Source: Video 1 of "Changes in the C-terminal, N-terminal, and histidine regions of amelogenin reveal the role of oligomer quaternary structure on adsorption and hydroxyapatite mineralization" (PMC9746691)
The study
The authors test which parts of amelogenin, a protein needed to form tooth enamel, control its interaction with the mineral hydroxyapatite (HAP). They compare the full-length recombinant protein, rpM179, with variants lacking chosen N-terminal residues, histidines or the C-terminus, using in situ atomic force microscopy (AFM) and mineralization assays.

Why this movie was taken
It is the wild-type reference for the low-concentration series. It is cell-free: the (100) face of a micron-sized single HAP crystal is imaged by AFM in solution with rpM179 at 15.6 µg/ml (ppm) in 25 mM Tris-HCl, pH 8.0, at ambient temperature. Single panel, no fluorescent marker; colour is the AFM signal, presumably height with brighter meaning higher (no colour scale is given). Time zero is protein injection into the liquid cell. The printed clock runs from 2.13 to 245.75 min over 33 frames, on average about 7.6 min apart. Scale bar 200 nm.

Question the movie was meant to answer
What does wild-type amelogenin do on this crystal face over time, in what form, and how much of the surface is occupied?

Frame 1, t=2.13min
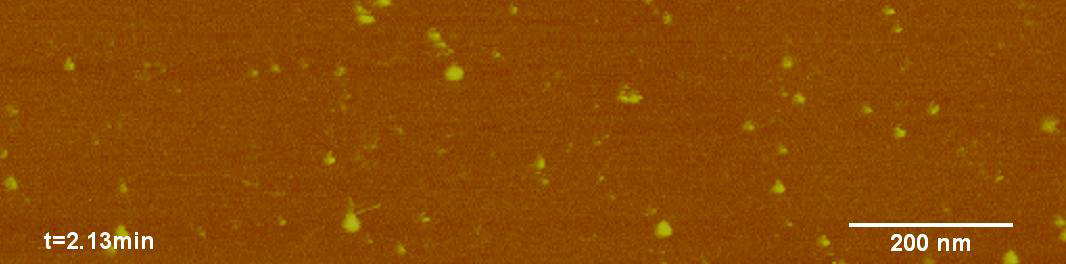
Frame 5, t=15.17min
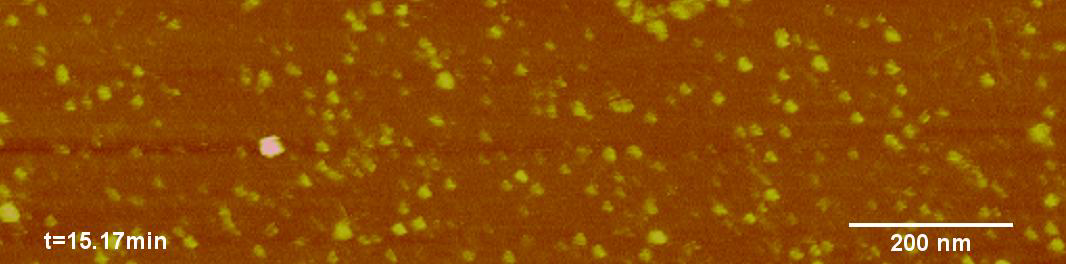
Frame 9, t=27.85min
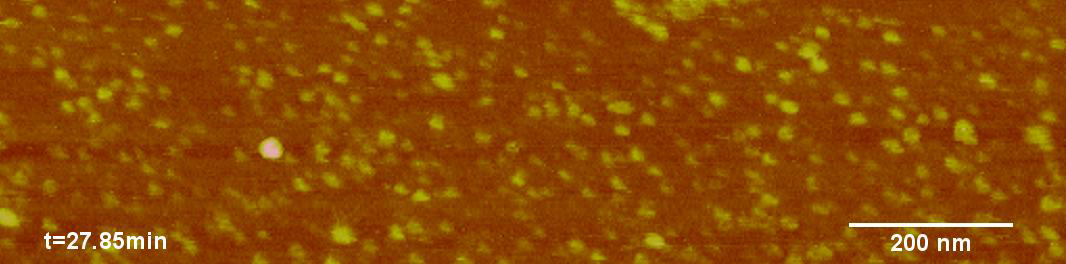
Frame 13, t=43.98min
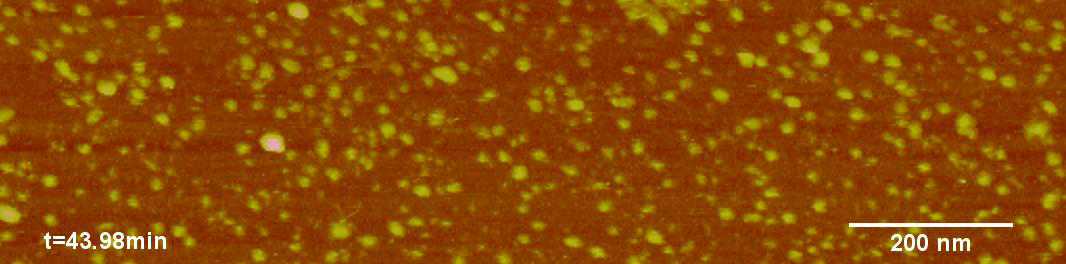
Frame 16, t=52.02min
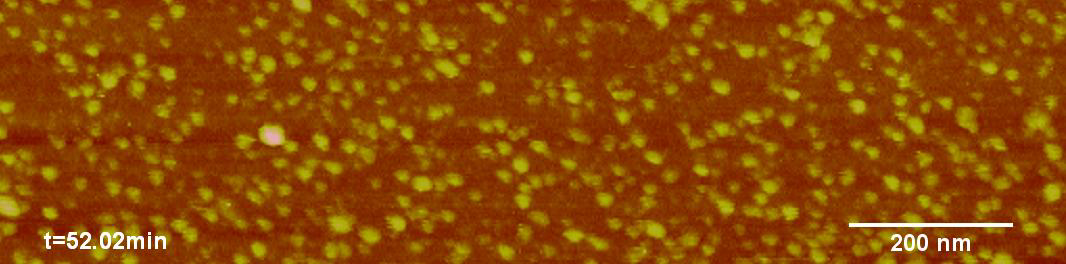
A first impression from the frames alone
A large particle carries flexible tethered strands from the first scan. One or two thin strands, each about 20-35 nm long, project from the same particle from 2.13 min and are still clear at 41-44 min, with number, bend and direction varying between scans. They keep one attached base while the free part moves, which fits a tethered polymer better than tip dragging. This length is within reach of a partly extended amelogenin chain, so the strands may be unfolded segments or short oligomer chains leaving a nanosphere. Other large particles, including the tall one, show no such strands, so this may be a distinct assembly state.

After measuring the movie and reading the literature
Strands on one particle may be background polymer
Thin bendable strands really do stick out of one particle in this enamel-protein movie, but thread-like material also lies on one crystal of the same study before any protein is added, so stray polymer is a likelier, though unproven, source than unfolded enamel protein.

What cannot be tested comes first: no movie identifies the strand material chemically, and there is no retrace, rotated scan or buffer-only injection. The cause is therefore inferred.

The strands themselves are real, on one particle in one movie. Two arms with visible free lengths of about 25 nm and 15 nm stand 19-30 grey levels above the crystal, where 300 control paths never exceed 13. They recur at one place from 2.13 min to about 47 min, then merge into the protein layer. They cross the scan rows and are not both copied on other large particles in frame 1, so a dragging or double tip is unlikely. One arm mostly keeps its direction. The other swings by about 20-30 degrees over 40 min, although in many single frames its contrast is too weak for a precise angle.

The reading as amelogenin chains is not supported. The same field holds a free strand of 149-172 nm, away from any large particle, absent at 2.13 min and present at 4.88 min. A fully extended amelogenin chain is about 64 nm. Threads also exist without protein: among six bare surfaces in Fig. S2, the H2 crystal clearly shows them, and five traced in Video 3 at t=0 are 34-87 nm long and similarly bright, though wider. In the next frame protein cover rises mainly at the top of the scan, fitting arrival after the first frame. TEM of the wild-type protein shows round oligomers and no strands.

The counts also limit my own explanation. Clear threads occur in one of five other movies and one of six bare surfaces; the wild-type bare surface shows none, and the strands in Video 1 are seen only after injection. An automatic count did not separate threads from crystal step edges, giving 13 hits in Video 3 but 10 in Video 13. Background polymer is therefore about 60% likely, an impurity in the protein stock 20%, amelogenin chains 15%. Poly-L-lysine, used to mount the crystals, is a candidate without literature support. Published amelogenin ribbons are wider, need calcium and phosphate and take days.

The paper shows bare-surface filaments in Fig. S2C, but the text I searched does not discuss them; a label covers or cuts this particle in Fig. 2A. What is left as new is one particle with two arms of unknown composition. Interest is low.

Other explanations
1) Polymeric impurity carried in with the injected protein, about 20%. For: strands seen only after injection in Video 1. Against: threads before injection on the H2 crystal; no chemical test. 2) Amelogenin strand, unfolded segment or oligomer chain (first reader), about 15%. For: 25 nm is within a 64 nm chain; one end stays attached; timing; no threads on the rpM179 bare surface. Against: 1 particle only, 0 of 5 other movies, a much longer free filament in the same field, threads without protein on the H2 crystal, none in TEM. 3) Amelogenin nanoribbon, about 3%: published full-length ribbons are 16.7 nm wide, need calcium and phosphate and take days (PMC4806362). 4) Tip or drag artefact, about 2%: arms cross scan rows, are not both copied in frame 1, and recur for over 40 min.

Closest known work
Nearest: PMC9746691 (opened, source), Fig. S2C, thread-like filaments on HAP without protein; differs in crystal, not attached to a swinging-arm particle, not discussed. PMC4806362 (opened, passages): amelogenin nanoribbons; thread form and protein family the same, width, ions and time differ. PMC3380901 (opened, passages): AFM of single tropomyosin chains on poly-lysine mica; similar short flexible contours, different molecule, imaged dry. PMC13045765 (opened, passages): poly-L-lysine for AFM capture; passages returned report no stray filaments, so no support for that identity. PMC3184955 (search abstract only): amelogenin has random-coil and extended regions. What is left as new: one particle with two arms, of unknown composition.

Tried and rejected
Noise: rejected by control paths. Fast-axis drag and double tip: rejected by orientation and other large particles in frame 1; later frames have neighbours that spoil the score. 'Distinct assembly state' from uniqueness: weakened, since free filaments also occur. Automatic filament count across movies: run, not specific, since step edges and spots were counted. Poly-lysine identity: no literature support found. Whether Fig. S2A is the same field as Video 1: not established.

